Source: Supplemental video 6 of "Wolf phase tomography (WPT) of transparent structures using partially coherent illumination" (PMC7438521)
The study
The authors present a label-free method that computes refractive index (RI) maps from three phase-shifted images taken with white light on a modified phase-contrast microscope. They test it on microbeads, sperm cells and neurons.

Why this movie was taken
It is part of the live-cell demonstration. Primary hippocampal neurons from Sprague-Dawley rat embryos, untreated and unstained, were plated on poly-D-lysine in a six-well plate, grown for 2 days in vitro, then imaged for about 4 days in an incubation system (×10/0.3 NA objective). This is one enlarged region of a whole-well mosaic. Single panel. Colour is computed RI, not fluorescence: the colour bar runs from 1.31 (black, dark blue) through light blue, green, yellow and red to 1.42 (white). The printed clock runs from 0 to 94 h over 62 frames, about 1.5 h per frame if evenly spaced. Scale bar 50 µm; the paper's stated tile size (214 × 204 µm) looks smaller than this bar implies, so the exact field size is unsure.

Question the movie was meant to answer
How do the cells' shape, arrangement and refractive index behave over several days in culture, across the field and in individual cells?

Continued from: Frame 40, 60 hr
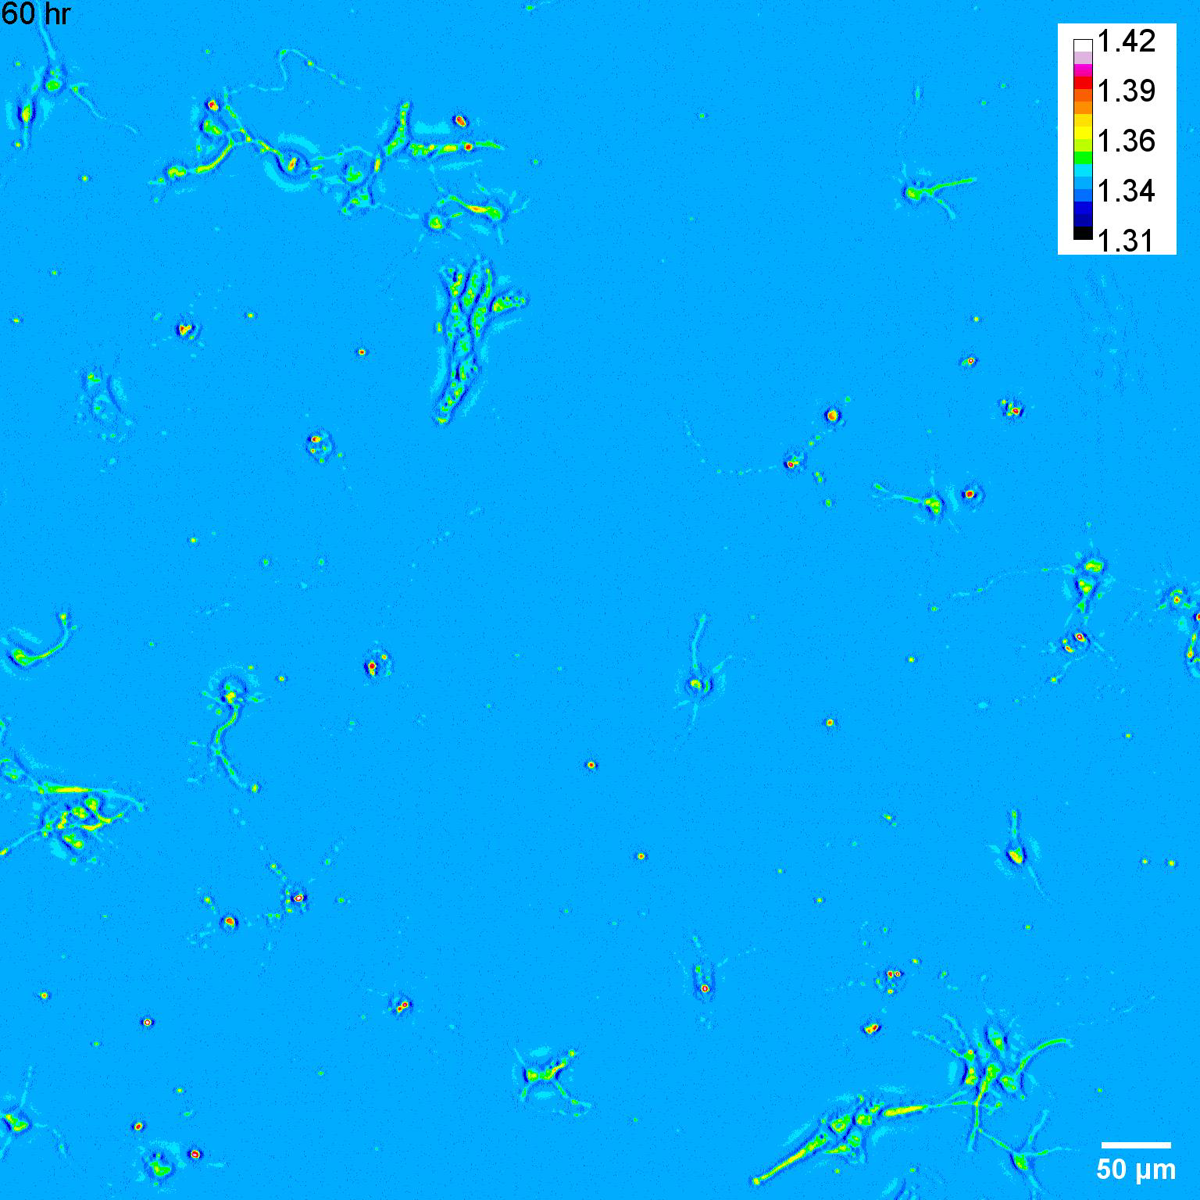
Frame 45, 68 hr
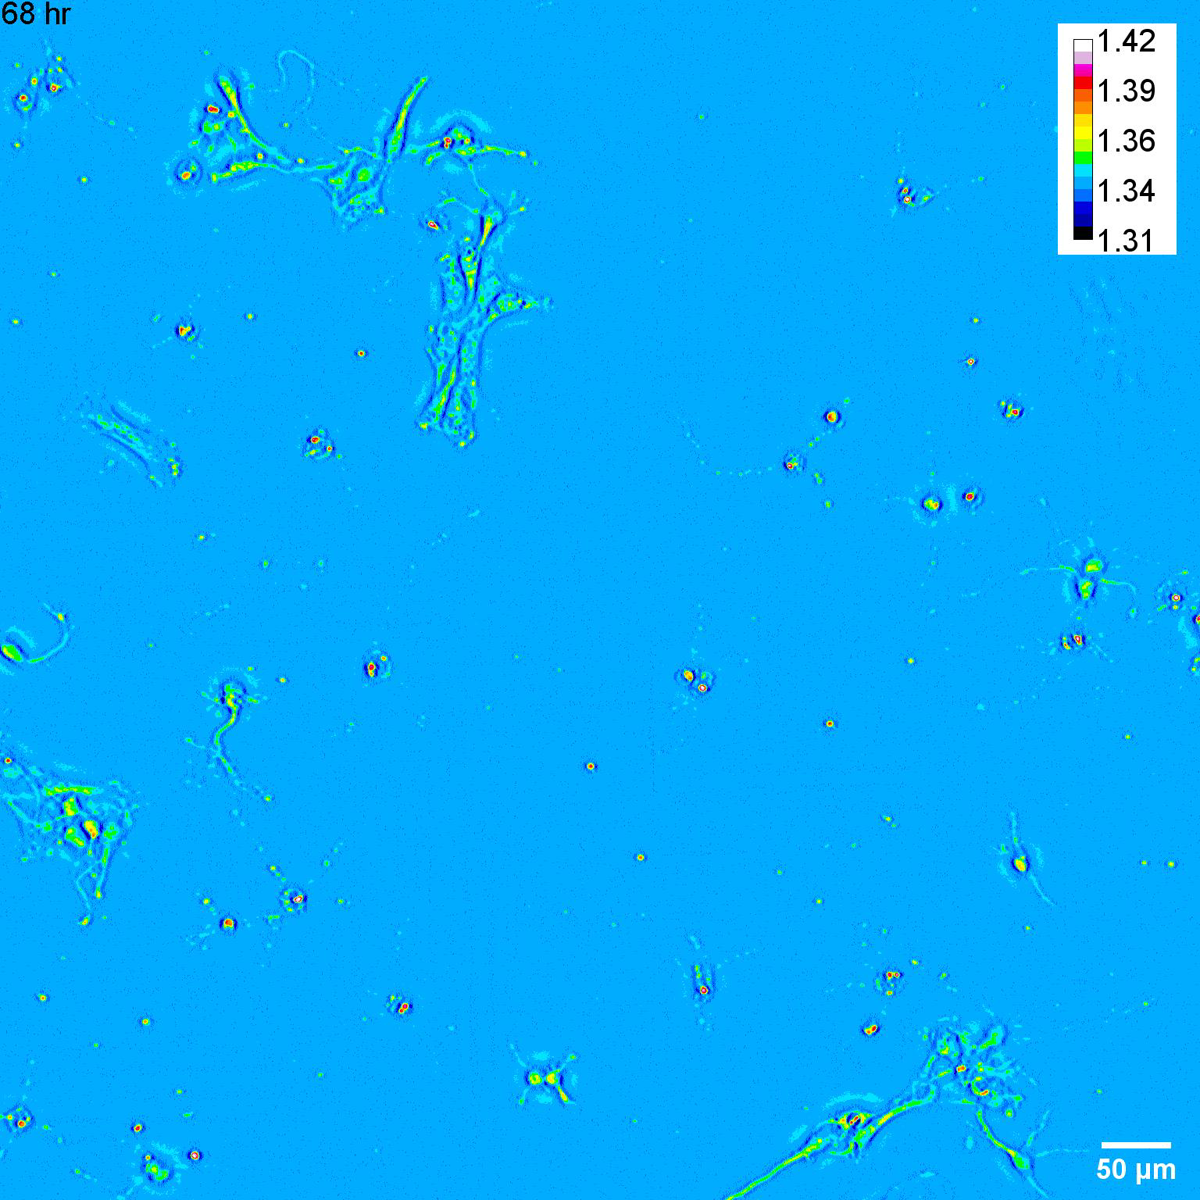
The die-off continues among isolated neurons, and contact does not reliably protect. The upper-right neuron condenses and breaks up from 62 h, the central one collapses by 65 h, and the touching top-left pair by 66 h. In the lower-right cluster, the distinct neurite-bearing somata on its right side give way to a ragged mass with dense cores from about 62 h, so neurons there are dying too. One two-lobed core then travels about 75 µm along the strand between 63 and 68 h, presumably carried by the motile cells it touches.

The probable glia or progenitors behave differently. The upper-centre cluster spreads and its cell bodies become paler, as expected if dry mass flattens into thinner cells. A neuron above reorients and joins it by 66 h, while that neuron's immediate neighbour condenses. The pale cell at left spreads until nearly invisible, then draws into a spindle about 90 µm long, probably by reorganising actin and adhesions. The left cluster sends out processes downward from about 63 h.

The bottom cell shows two dense rounded bodies at 68 h, but it keeps its neurites and never rounds up as a whole, so division is unlikely; early death or two touching neurons remain possible.

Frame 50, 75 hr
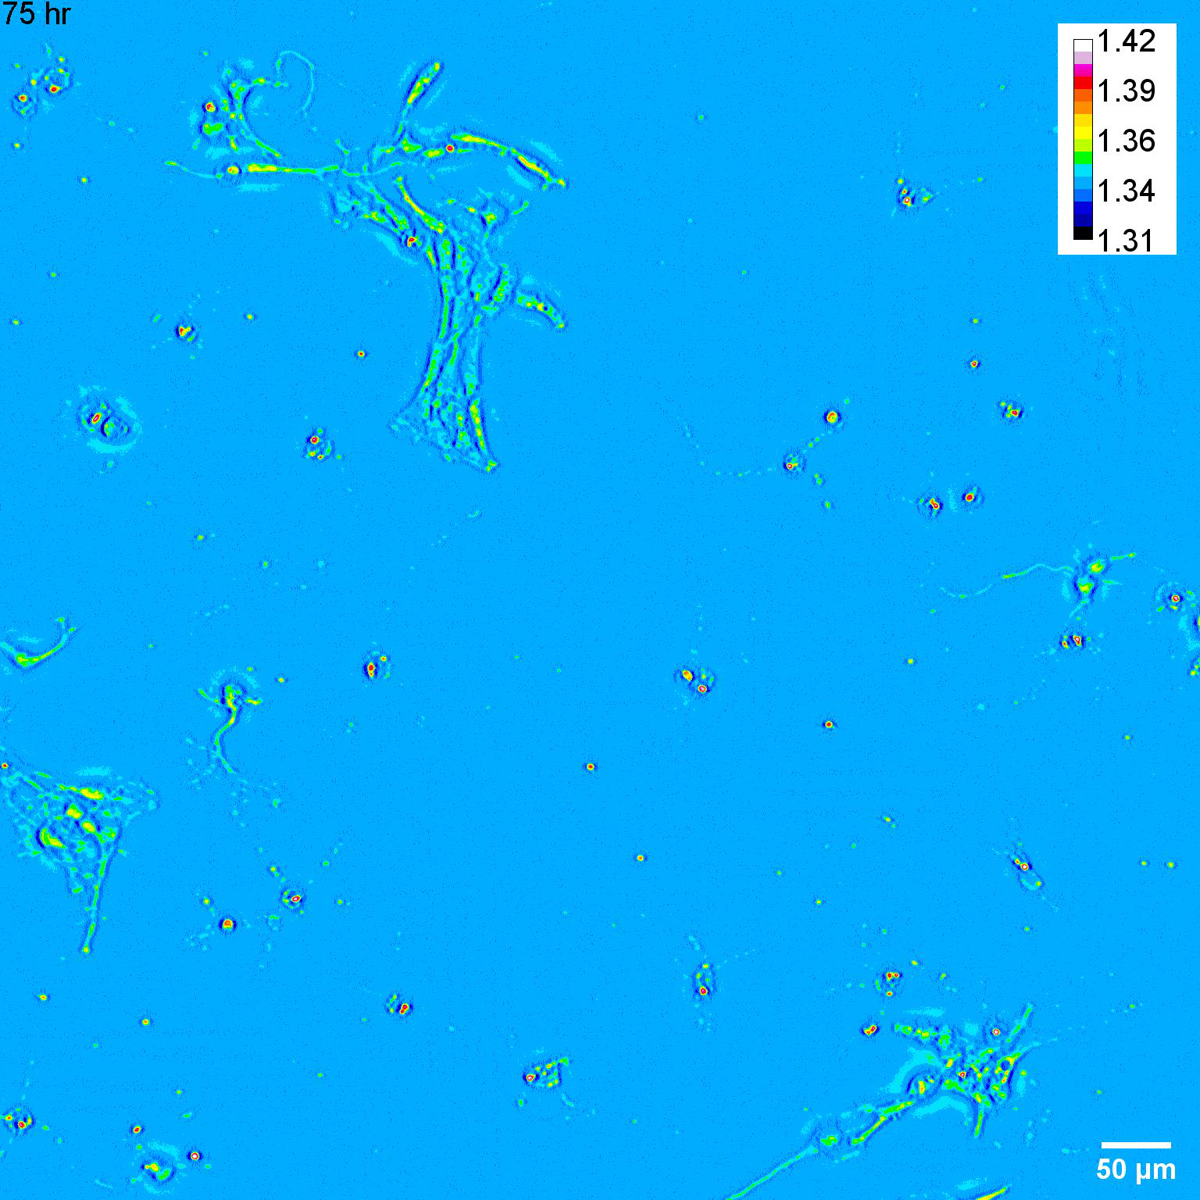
The culture is now dividing into a shrinking set of isolated neurons and a network of motile, probably glial or progenitor, cells. The upper-centre cluster merges with the group above it by about 71 h, forming one continuous strand of elongated cells. Its side-branch cell rounds at 71 h around a dense bar and is elongated again by 72 h; this fits mitosis, though I cannot resolve two daughters. In the top strand, two dense plates about 15 µm apart in the same frame may be chromosomes separating. The pale left cell keeps remodelling, growing a long tail by 74 h, then rounds up within about 1.5 h around a core near 1.39. That could be mitotic rounding or early death.

The bottom cell's two bodies condense and fragment by 74-75 h, so it has died, and the lower-right spindle-shaped neuron collapses by about 71 h. The paired neurons at right survive. Their left process, already about 90 µm long at 49 h, had faded to a thread and thickens again along the same course after 72 h, so this is renewal of an old process rather than new growth.

The lower-right mass sends out new arms, so living cells persist among the dense cores.

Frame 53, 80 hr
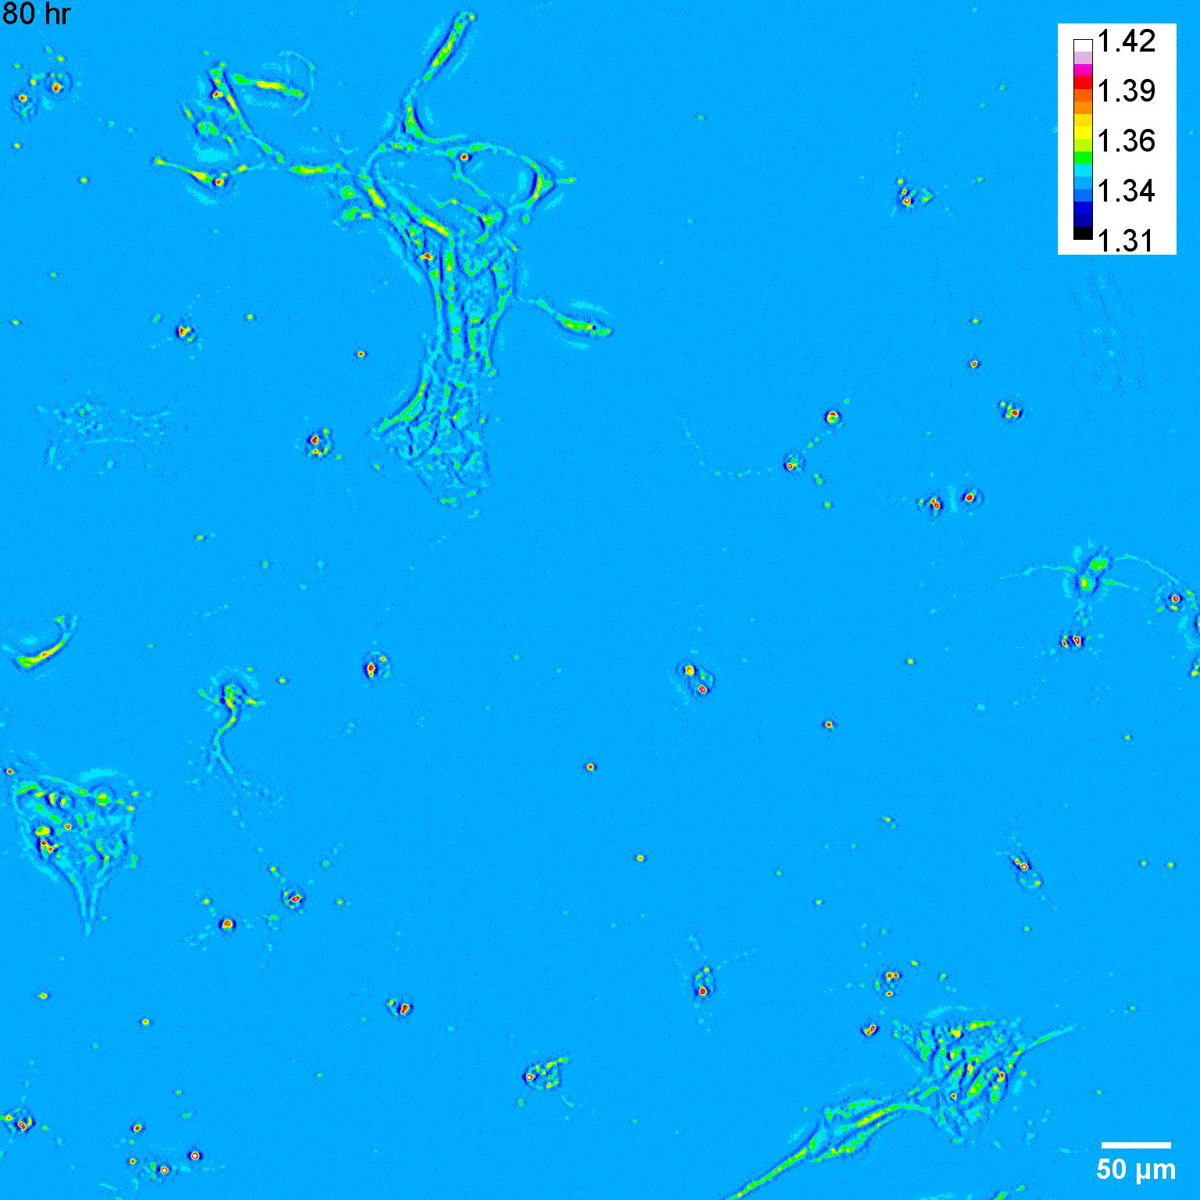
The probable glia and progenitors are now spreading outward while the remaining neurons rework their processes. The pale left cell settles one earlier question: after rounding at 75 h it re-flattens by 77 h and is almost index-matched to the medium by 80 h, so it was not dying. Mitosis or brief loss of adhesion could explain this, but I cannot count daughters, and the 1.39 core may have been attached debris.

The upper-centre strand advances its broad, pale lower margin by about 30 µm, probably through actin-driven spreading, while its side-branch and top cells move outward on thin tethers. The lower-right mass fills in from separate arms to a flatter sheet by 77 h, still dotted with dense cores.

The right-hand neuron pair's long left process thins while another, about 70 µm long, thickens on the opposite side. Such processes here fade and return along fixed courses, so this may be a shift of material between neurites rather than a change of polarity. Meanwhile, the left cluster's two downward processes converge and shorten only slightly, and the cluster gains dense cores, suggesting some members are dying. The bottom-left cell collapses by 79 h.

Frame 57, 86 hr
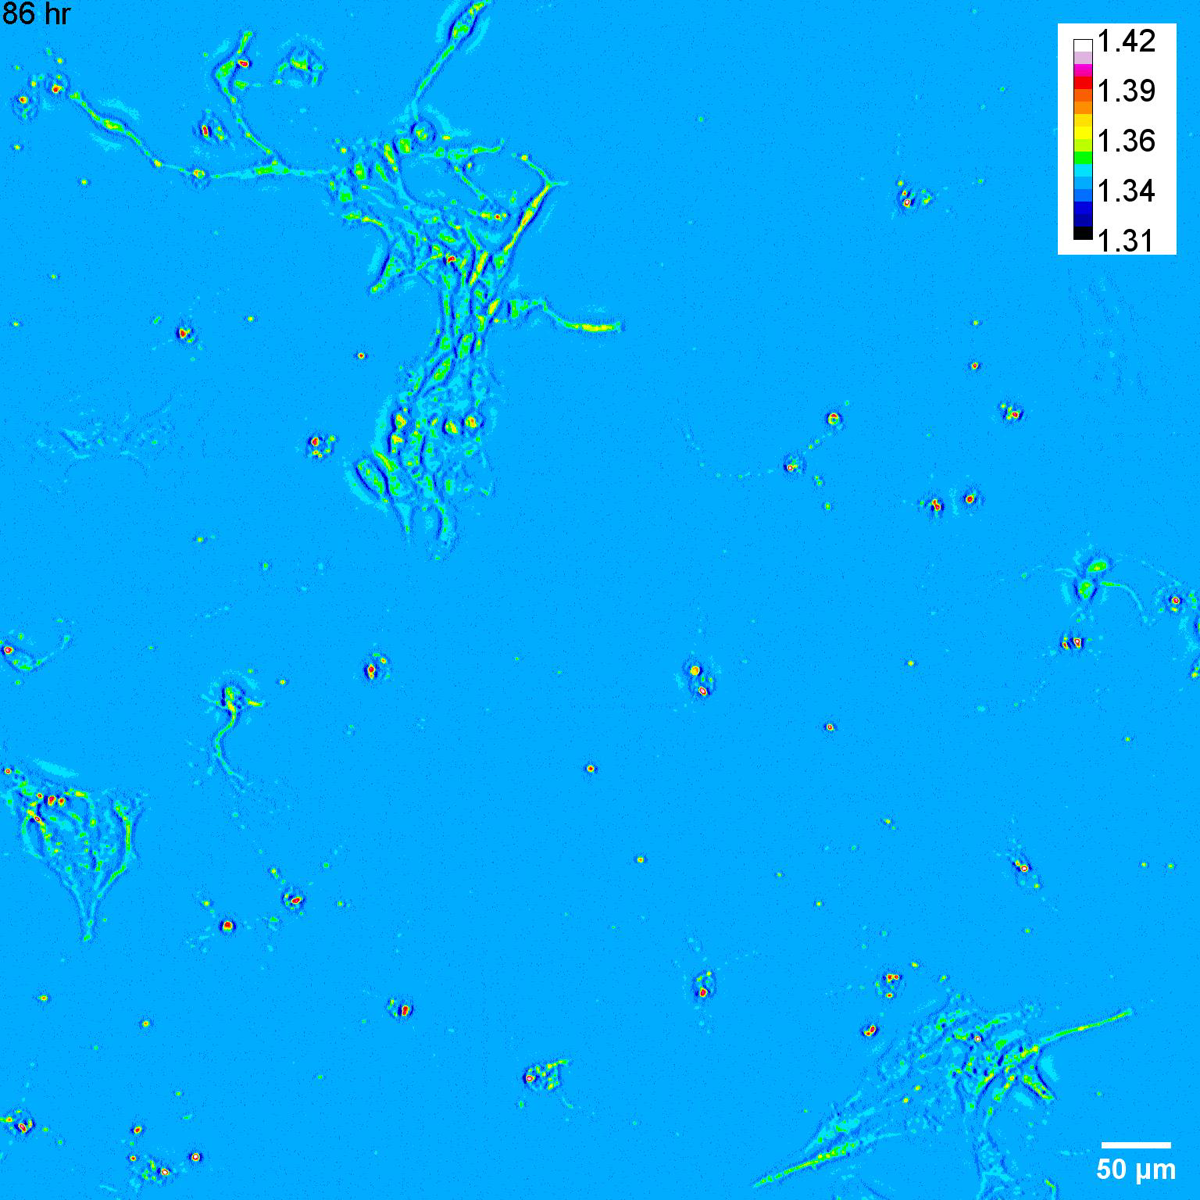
The upper-centre sheet is dividing again, supporting the progenitor or glial identity. At 83 h two of its cells are rounded, each with a dense central bar suggesting chromosomes aligned at metaphase. By 85 h paired bodies lie near the upper one, and by 86 h two further pairs of compact, dense bodies sit in the lower sheet, probably new daughters not yet re-flattened. Without a DNA stain, death of some remains possible. The sheet's lower margin also advances about 30-40 µm, mostly by 83 h, and a cell at its upper left pushes its tip outward by about 75 µm while staying tethered.

The lower-right mass fans into a thin sheet, extending its right arm about 40 µm and a new process downward. Few dense cores remain visible, so I may have read too many of them as dead cells.

Neurons gain nothing comparable: the right-hand pair's left process fades again while its right-hand processes persist, one dimming as its neighbour thickens, and the already collapsed neurons stay inert.

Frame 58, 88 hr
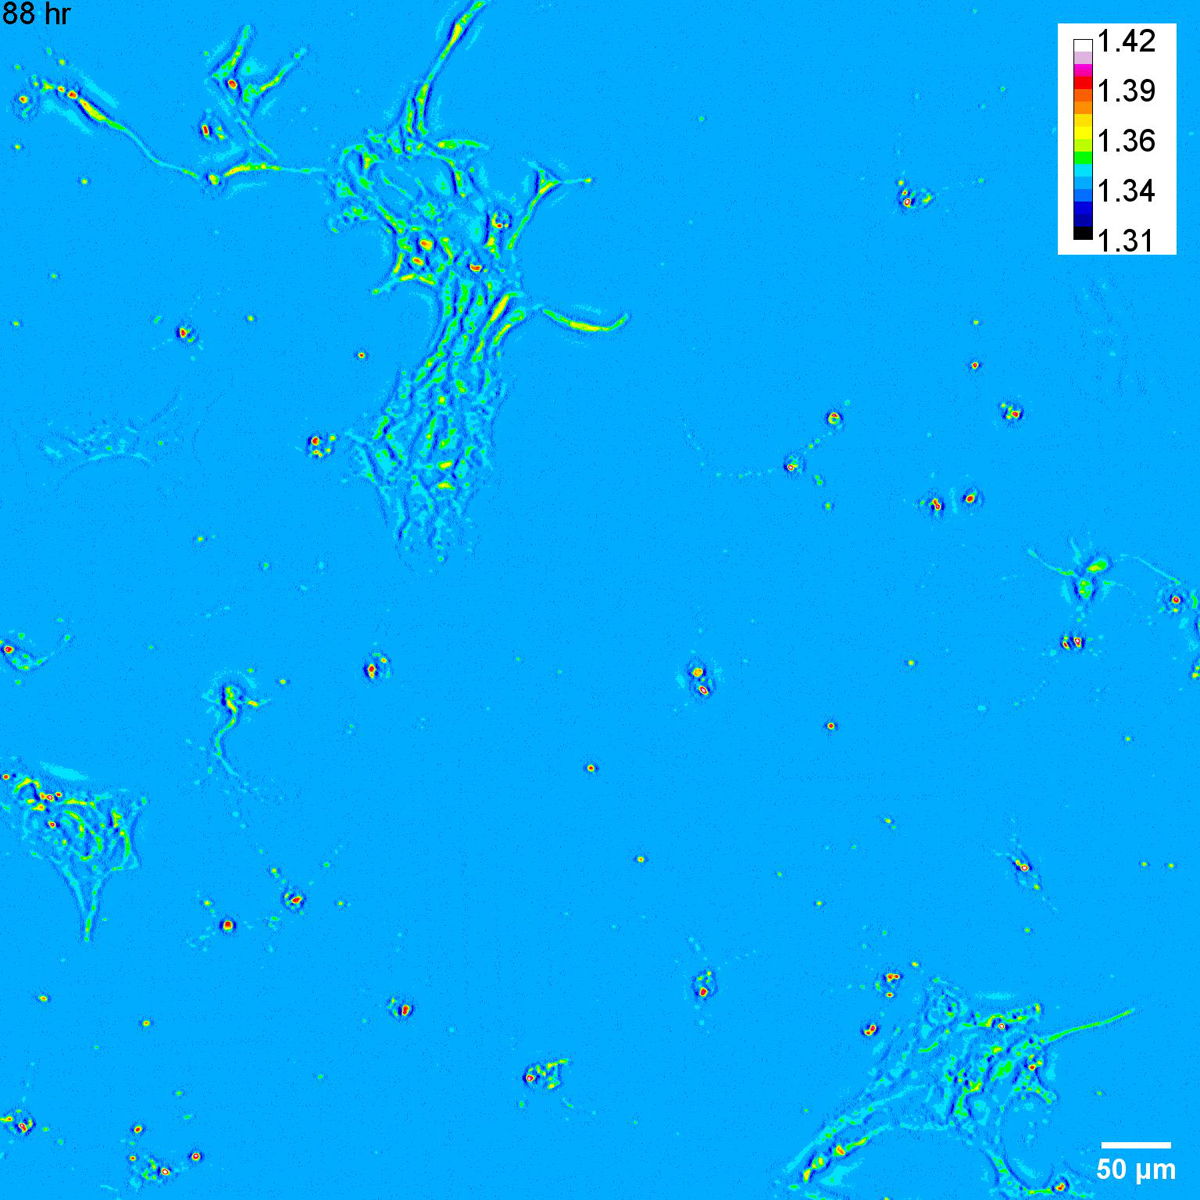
The upper-centre sheet is turning compact cells back into flat ones, while new pairs appear, which strengthens the reading that its cells are dividing. The dense pairs seen in its lower part at 86 h are gone by 88 h. Paler, spread cells fill that area, with no condensed fragments in their place, so the pairs were probably daughters re-adhering and thinning. A fresh pair of short, parallel dense bars about 16 µm apart now lies in the lower sheet, as expected of late anaphase. Two elongated, parallel dense bodies about 15 µm apart lie higher in the sheet, possibly separating chromosomes too. A nearby ring-like body with an off-centre dense core could instead be dying.

The sheet widens leftward to the remains of a dead neuron while its lower margin barely moves. Outlying cells pull away: the side-branch cell is a spindle on a faint tether, and the upper-right cell shifts its mass about 30 µm outward.

The lower-right sheet also flattens further, but retracts its left arm about 25-30 µm, so spreading is not one-way. The right-hand neuron pair rearranges its processes without net growth.

